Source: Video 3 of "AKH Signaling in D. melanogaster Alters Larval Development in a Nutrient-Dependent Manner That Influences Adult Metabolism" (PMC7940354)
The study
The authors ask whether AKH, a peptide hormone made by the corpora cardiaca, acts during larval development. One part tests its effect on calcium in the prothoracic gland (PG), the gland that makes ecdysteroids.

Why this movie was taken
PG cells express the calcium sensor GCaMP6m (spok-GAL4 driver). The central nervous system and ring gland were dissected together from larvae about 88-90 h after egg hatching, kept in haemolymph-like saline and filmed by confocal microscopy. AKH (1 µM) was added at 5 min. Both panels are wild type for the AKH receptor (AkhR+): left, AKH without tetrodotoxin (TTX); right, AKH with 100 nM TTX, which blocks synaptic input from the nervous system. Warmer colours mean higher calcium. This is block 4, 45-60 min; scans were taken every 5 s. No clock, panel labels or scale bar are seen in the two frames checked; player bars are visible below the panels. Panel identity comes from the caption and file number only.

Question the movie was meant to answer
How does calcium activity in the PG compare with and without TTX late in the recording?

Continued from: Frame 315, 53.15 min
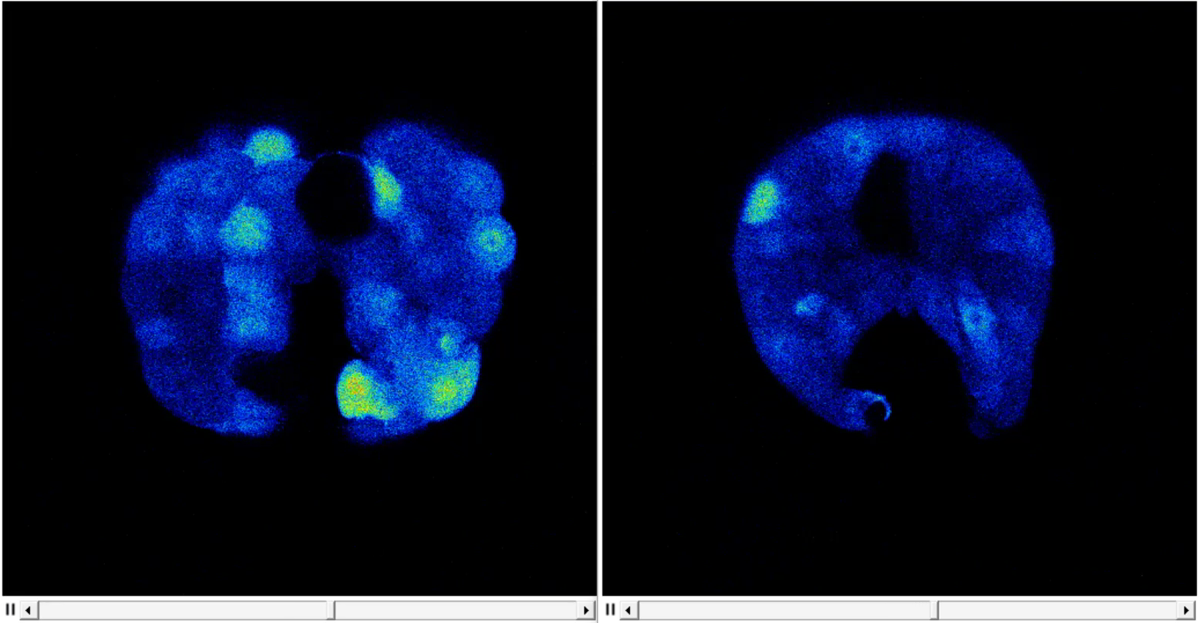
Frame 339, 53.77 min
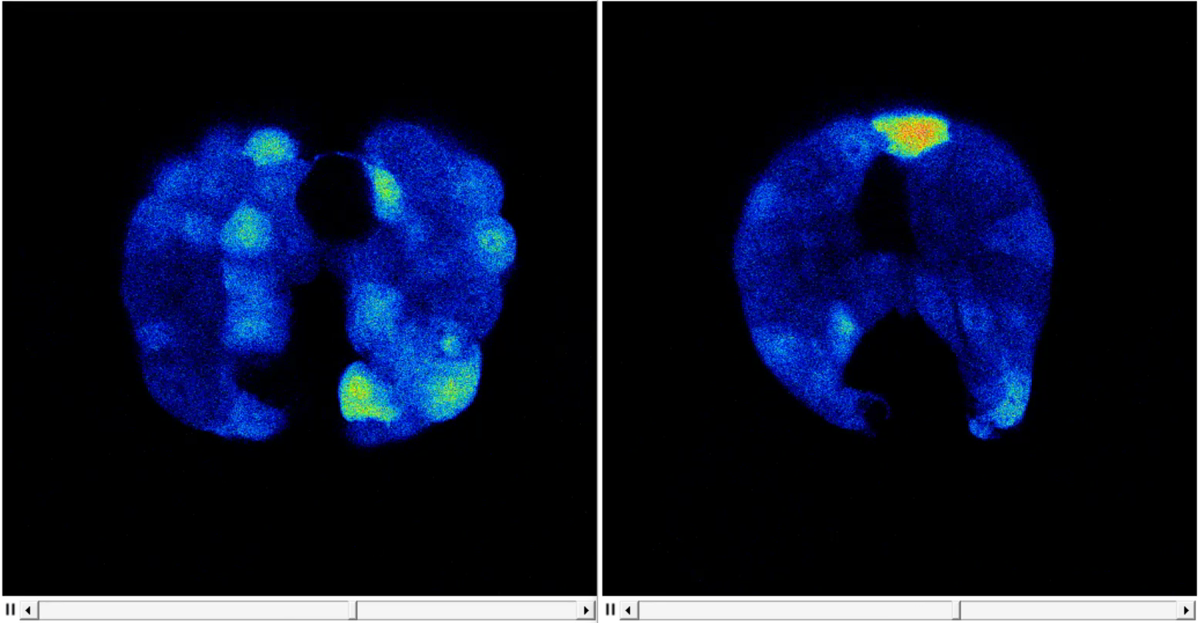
With TTX, a PG cell group at the midline, where the two lobes join, fires from a local start into the strongest response of this interval. Calcium first jumps in a small patch at one end while the adjoining tissue rises only weakly; about 12 s later the whole region is raised, and it is still strengthening. Such a delayed takeoff fits IP3 or calcium crossing from a small cell, or one cell igniting at a local release site; the border is not clear enough to decide.

The thin rim proves to belong to a lobe-tip cell curved around an unlabelled space, which peaks and clears within about 12-18 s. The opposite tip then fires, its rise again spreading forward before fading, so this tip may be a recurrent starting site. The small inner cell fades as its neighbour beside the central gap rises, another possible relay, while the upper lateral cell recovers.

Without TTX, the sustained cells barely change.

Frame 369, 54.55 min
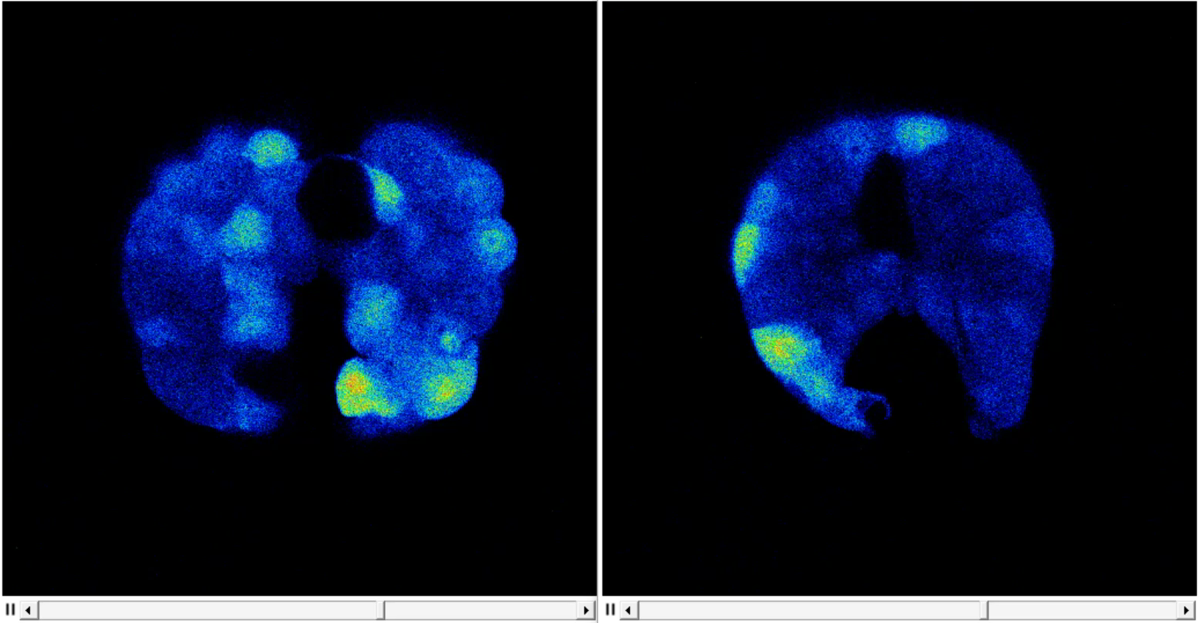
With TTX, the midline PG group shuts down in steps that suggest two cells. The small patch that fired first clears while the larger region stays at its peak, leaving a sharp border between them. The larger region then loses most of its calcium over about 25 s. I had called the border too unclear to decide; this favours a small cell recruiting a larger one, each then clearing on its own timer.

As that group fades, a lateral cell and the tissue leading to its lobe tip rise within about one or two scans, too fast to read a direction. The curved tip cell fires again about a minute after its last peak, then dims while the lateral cell stays high, so its release machinery had recovered. A cell farther up that edge climbs at nearly the same time, with dim tissue between, so it probably started separately.

Without TTX, the sustained pattern persists; the lobe-tip cell and its lateral neighbour strengthen modestly, although slight tissue movement may contribute.

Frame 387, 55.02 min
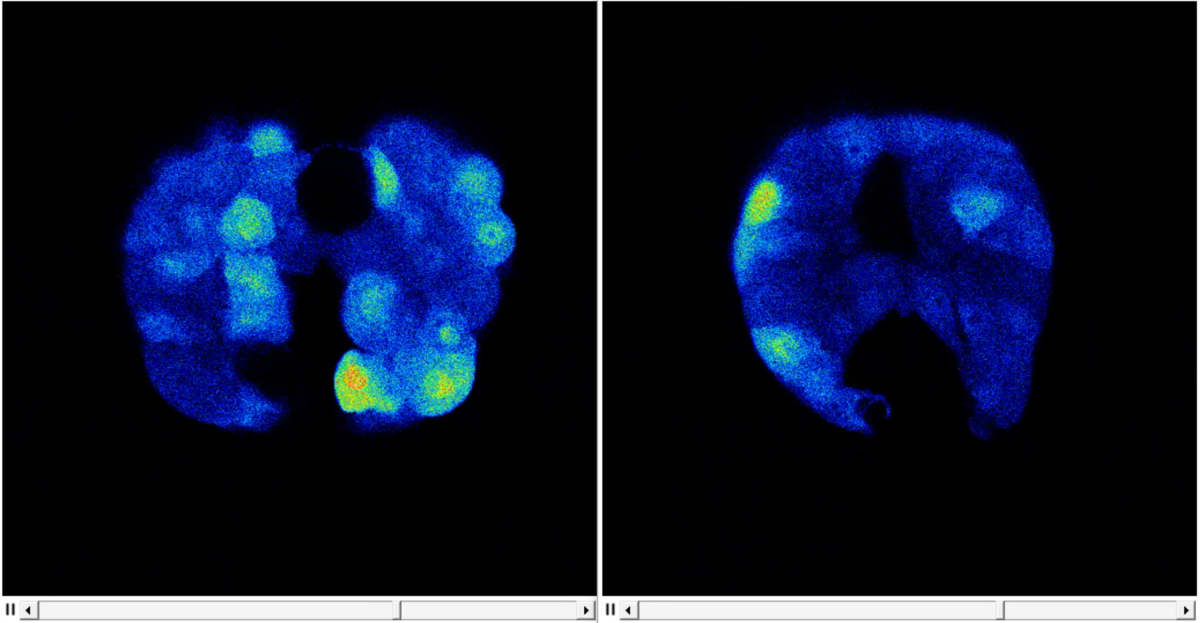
With TTX, the PG relays calcium between two neighbours on the lateral edge. The cell that had just fired stays raised while the next one, farther from the lobe tip, climbs from a weak rise to this gland's strongest level within about 15 s. The first cell then fades, so recruitment precedes clearance, again consistent with IP3 or calcium crossing junctions. The lateral cell nearer the tip peaks early and declines over about 25 s, and the last raised midline tissue clears within about 15 s. An inner cell of the opposite lobe starts late and rises clearly within about 10 s, too far away to be a simple extension of this relay.

Without TTX, the sustained cells persist. The column beside the central gap dims and recovers as the tissue shifts back and forth, so its flicker probably reflects a changing optical section, not calcium. In contrast, the cell next to the ringed lateral cell rises modestly even when matching tissue positions are compared, and another cell beside the column may be starting to respond.

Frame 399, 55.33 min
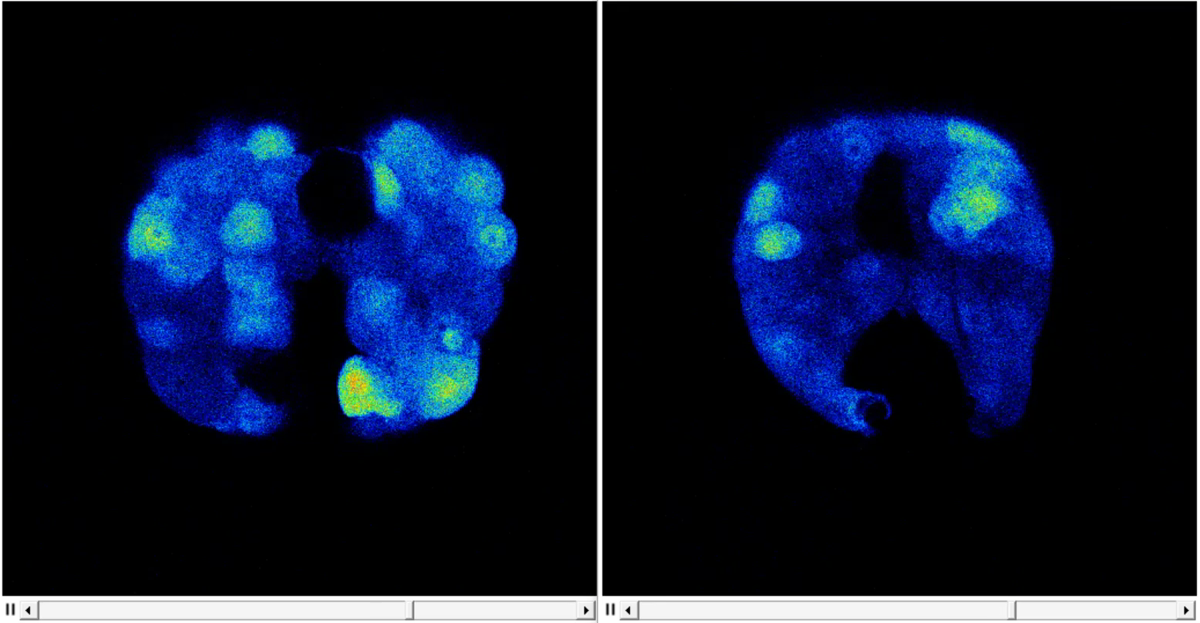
With TTX, an inner PG cell appears to recruit tissue on its outer side, much as in this lobe's earlier relay. The inner cell climbs over about 15 s; the tissue between it and the gland's edge then jumps within about one scan, after only a faint rise at the edge itself. Delayed threshold crossing fits IP3 or calcium spread, but the edge may have started separately, and the jump is too quick to order. In the opposite lobe, the strongest cell fades over about 20 s as its next neighbour rises within 10-15 s, extending that relay; the cell nearer the tip clears, and the curved tip cell peaks briefly again, about a minute after its last firing.

Without TTX, the ringed lateral cell fires again, about three minutes after its previous rise and for the third time since it faded at the start. It climbs over about 15 s, brightest around its dim nucleus, after its inner neighbour's weak rise. The repeated spacing and order point to an intrinsic slow rhythm, perhaps paced by the inner neighbour, and explain the tentative response I noted beside the column. An upper cell of the opposite lobe also rises modestly, while the sustained cells largely persist. Both glands can therefore add local transients, but with TTX they stand out from a quieter background.

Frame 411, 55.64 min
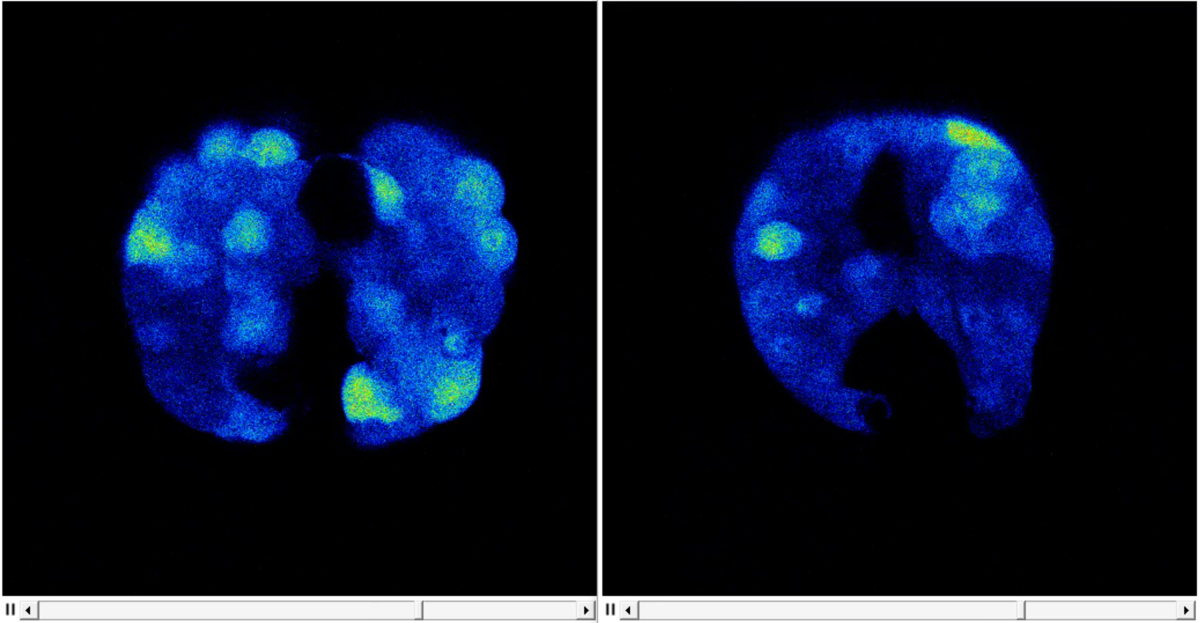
With TTX, calcium in one PG lobe peaks progressively outward: the inner cell begins to clear while the neighbouring cell, now showing a dimmer nucleus, peaks briefly and then declines. The edge tissue keeps climbing over about 15 s to this gland's strongest level. The edge did not wait for the middle cell: both reach half their rise together, about 20 s after the inner cell. The inner cell may therefore have recruited both, probably by IP3 or calcium crossing junctions, but a separate start at the edge stays possible. In the opposite lobe, one of two adjacent lateral cells clears within about 10 s while the other stays high, so clearance timing differs even between neighbours. A small inner cell there rises late, separated from them by dim tissue, and the curved tip cell's rim fades.

Without TTX, an upper cell beside a sustained one rises over about 15-25 s, another possible local recruitment. The opposite lobe's upper cell drops back close to baseline within about 10 s, so its modest rise was a transient. Most sustained cells persist; the lobe-tip cell dims slightly, but the tissue shifts at the same time.

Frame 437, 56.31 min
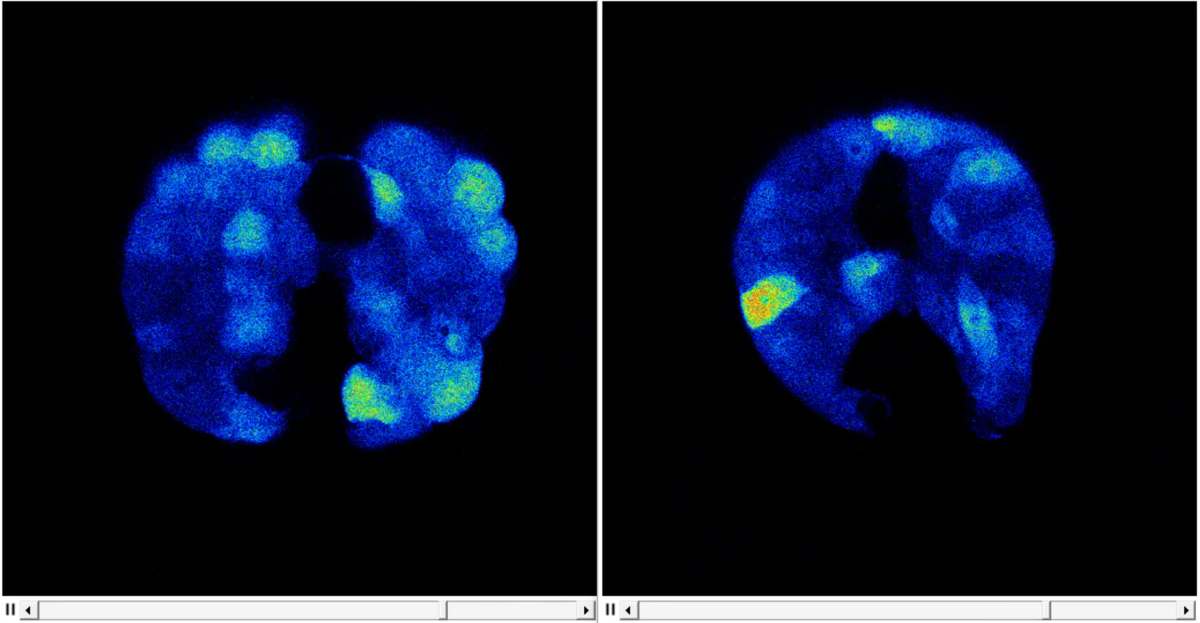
With TTX, a large lateral PG cell fires to this gland's strongest level, beginning right beside the small inner cell that was already raised. It climbs within about 15-20 s, then holds while the small cell fades; I had described that cell as isolated, but it may have recruited this neighbour. A cell beside the central gap rises at nearly the same time, across dim tissue, so probably separately.

At the midline, a small patch lights up about 20 s before the larger adjoining region strengthens. This repeats the order seen near 53.8 min, which supports a recurrent small starter cell and a delayed follower, consistent with IP3 or calcium crossing junctions. The edge tissue of that lobe clears over about 25 s, but its nucleus-ringed neighbour stays raised, so "peaks briefly and then declines" was premature. The elongated cell there rises over about 20 s, apart from these.

Without TTX, the lateral cell that fired clears over about 25-30 s and an upper lateral cell in the opposite lobe strengthens modestly; most sustained cells persist.

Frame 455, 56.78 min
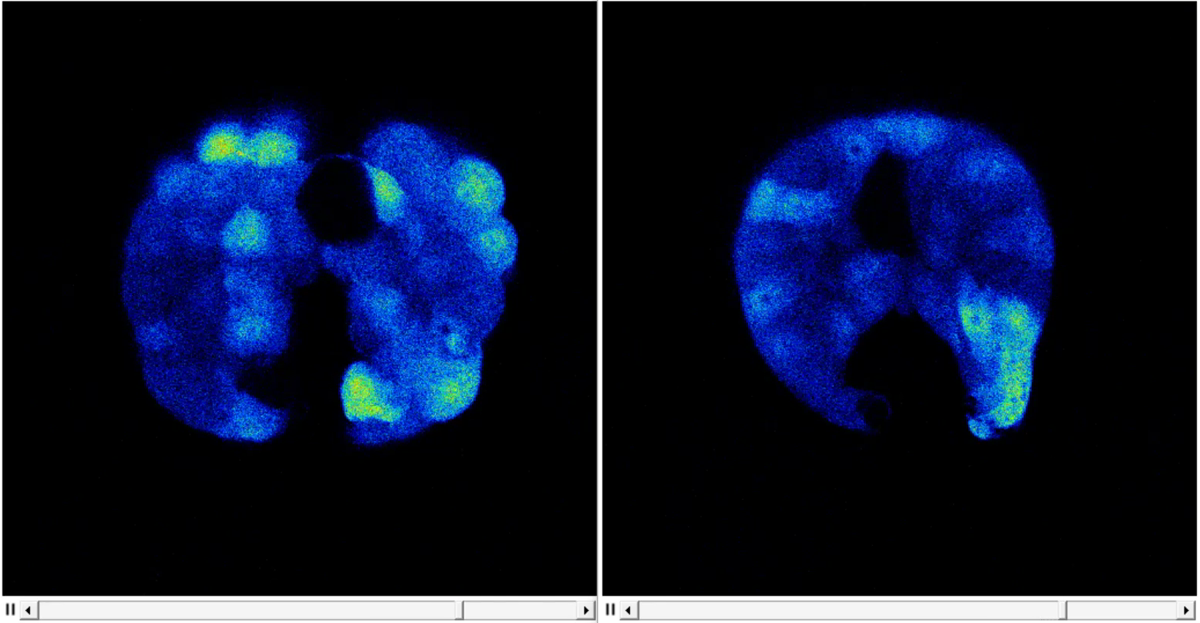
With TTX, the PG lobe tip again starts a calcium response that travels forward. A small cell at the very tip rises within about one scan, the tissue next to it takes off about 5-10 s later, and the rise then fills the lateral side of the lobe over about 15 s, stopping level with the nucleus of the already raised elongated cell. A similar forward spread from this tip appeared near 51 and 53.8 min, so it looks like a recurrent starting site, cycling at roughly three minutes. The delay and then stepwise advance fit IP3 or calcium crossing junctions, though part of the spread could be a wave inside one long cell.

Elsewhere in that gland, the strongest lateral cell clears in about 25 s, exposing its nucleus, and the midline patch, gap cell and opposite upper cells also decline. An upper lateral cell and its inner neighbour rise moderately over 15 s, well away from the tip.

Without TTX, a cell beside the central gap fires for only about 15 s, while a large upper cell of the opposite lobe rises weakly at the same time. Another upper cell strengthens beside its sustained neighbour; the other sustained cells barely change. This gland can therefore also make brief transients.

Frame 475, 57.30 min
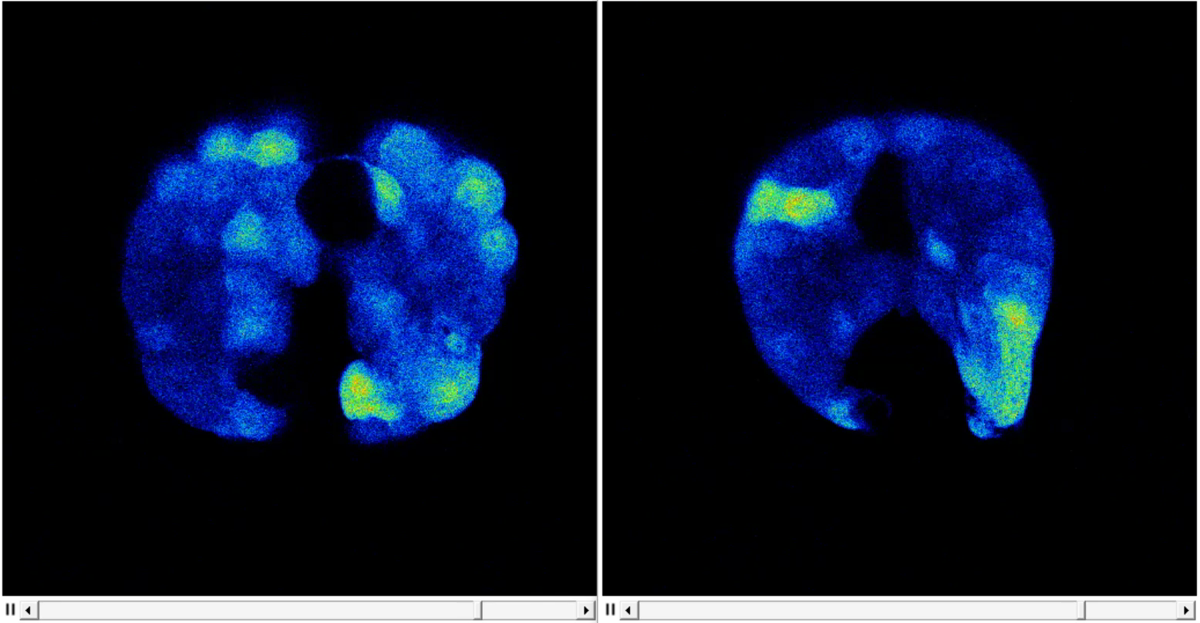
With TTX, the same upper pair of PG cells fires again. The two start together; the lateral cell is the stronger at first, then its inner neighbour climbs past it within about 15 s to the strongest level here, and both hold. When this pair fired near 49.7 min the inner cell led by about 10 s, so their order is not fixed. They may excite each other, with IP3 or calcium crossing junctions, or share a trigger.

In the opposite lobe, the nucleus-ringed elongated cell clears over about 20 s while the lateral strip beside it stays high, peaking at its forward end. They are therefore probably separate cells with separate clearance timing. A cell on the inner side of that lobe tip, beside the central gap, then jumps within about 10 s, so the response has moved inward as well as forward. Tissue ahead of the strip rises weakly, perhaps a next recruit not yet at threshold. A small inner cell rises over about 10-15 s, and the curved tip cell starts last, in the other lobe, so independent starts continue.

Without TTX, the large upper cell and the one beside the central gap in the opposite lobe rise together again, modestly, over the last 10-15 s, about 50 s after their previous joint rise; most sustained cells barely change.

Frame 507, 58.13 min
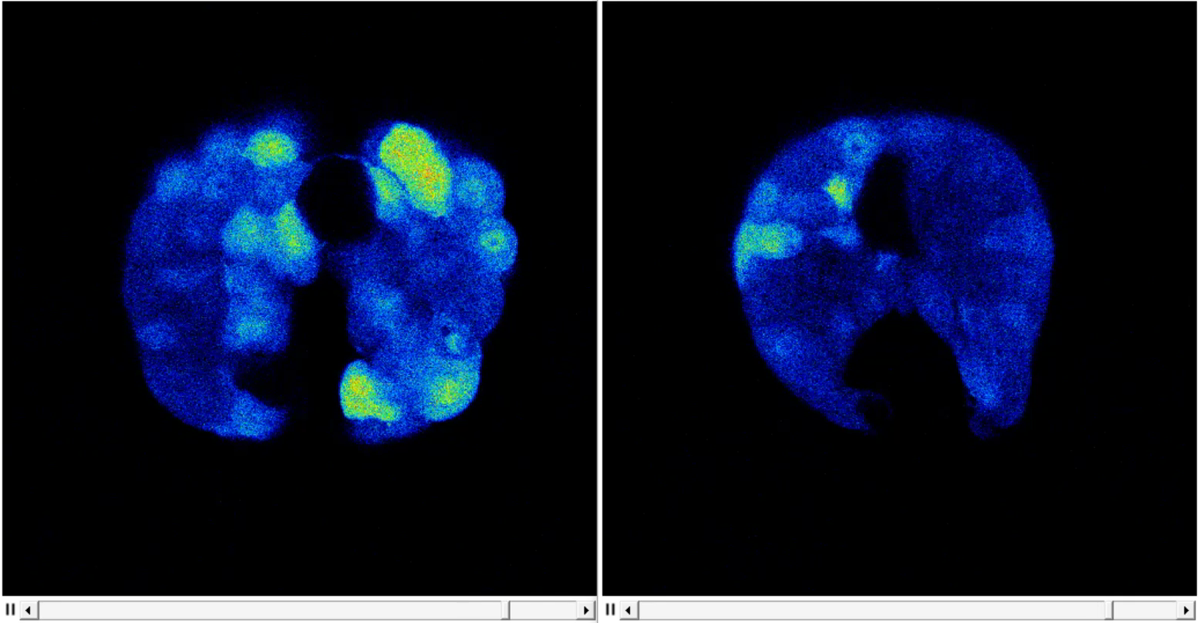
With TTX, a PG calcium relay branches. The raised upper pair holds while the next lateral cell, already weakly raised, jumps within about 10 s. On the pair's inner side the rise edges toward the central gap, where a small cell fires 15-25 s later and peaks as the pair clears. A cell recruiting neighbours on two sides fits IP3 or calcium crossing junctions, each neighbour with its own threshold delay. The opposite lobe falls almost silent within about 50 s: its lateral strip clears first and the inner tissue near the tip last. The weakly raised tissue ahead of the strip never fires, so it was not a next recruit. The curved tip cell clears within about 8 s.

Without TTX, the large upper cell peaks and dips, then fires within about 15 s to one of this gland's strongest levels. The cell beside the central gap, in the opposite lobe, jumps at nearly the same time and is already declining. The two are well separated and have now risen together three times in under two minutes, within one or two scans each time, so shared neuronal input is a real possibility, though chance cannot be excluded in one gland. Two other upper cells subside; most sustained cells persist.

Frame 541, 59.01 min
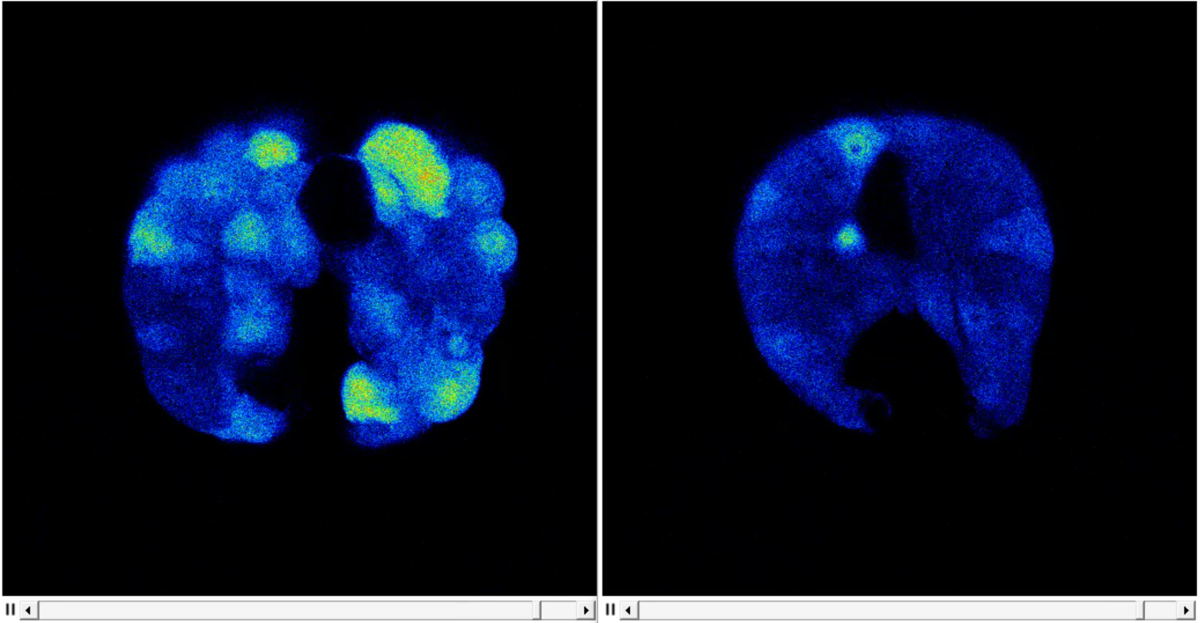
With TTX, the PG relay continues along the central gap. A second small cell there is weakly raised while the first is high, stays weak for about 25 s, then jumps within about 10 s to this gland's strongest level as the first nears baseline. Neighbour recruitment by IP3 or calcium crossing junctions fits again, although the raised lateral cell is another possible source. That lateral response clears first at the gland's edge and about 25 s later in its inner part, so it may be two cells. The upper ringed cell strengthens gradually over about 50 s, while the opposite lobe stays almost silent.

Without TTX, the large upper cell dips for about 10-20 s and recovers, so it oscillates around a raised level; tissue toward the gap then joins it. The gap cell that had fired with it clears within about 15 s and rises again only weakly after the large cell recovers, so they stay loosely in step but differ in size and duration; shared input is possible but unproven. The ringed lateral cell in the gap cell's lobe fires again over about 25 s, about 3.5 min after its last rise. Most sustained cells persist, so late activity here remains plateaus plus transients, against mostly transients with TTX.

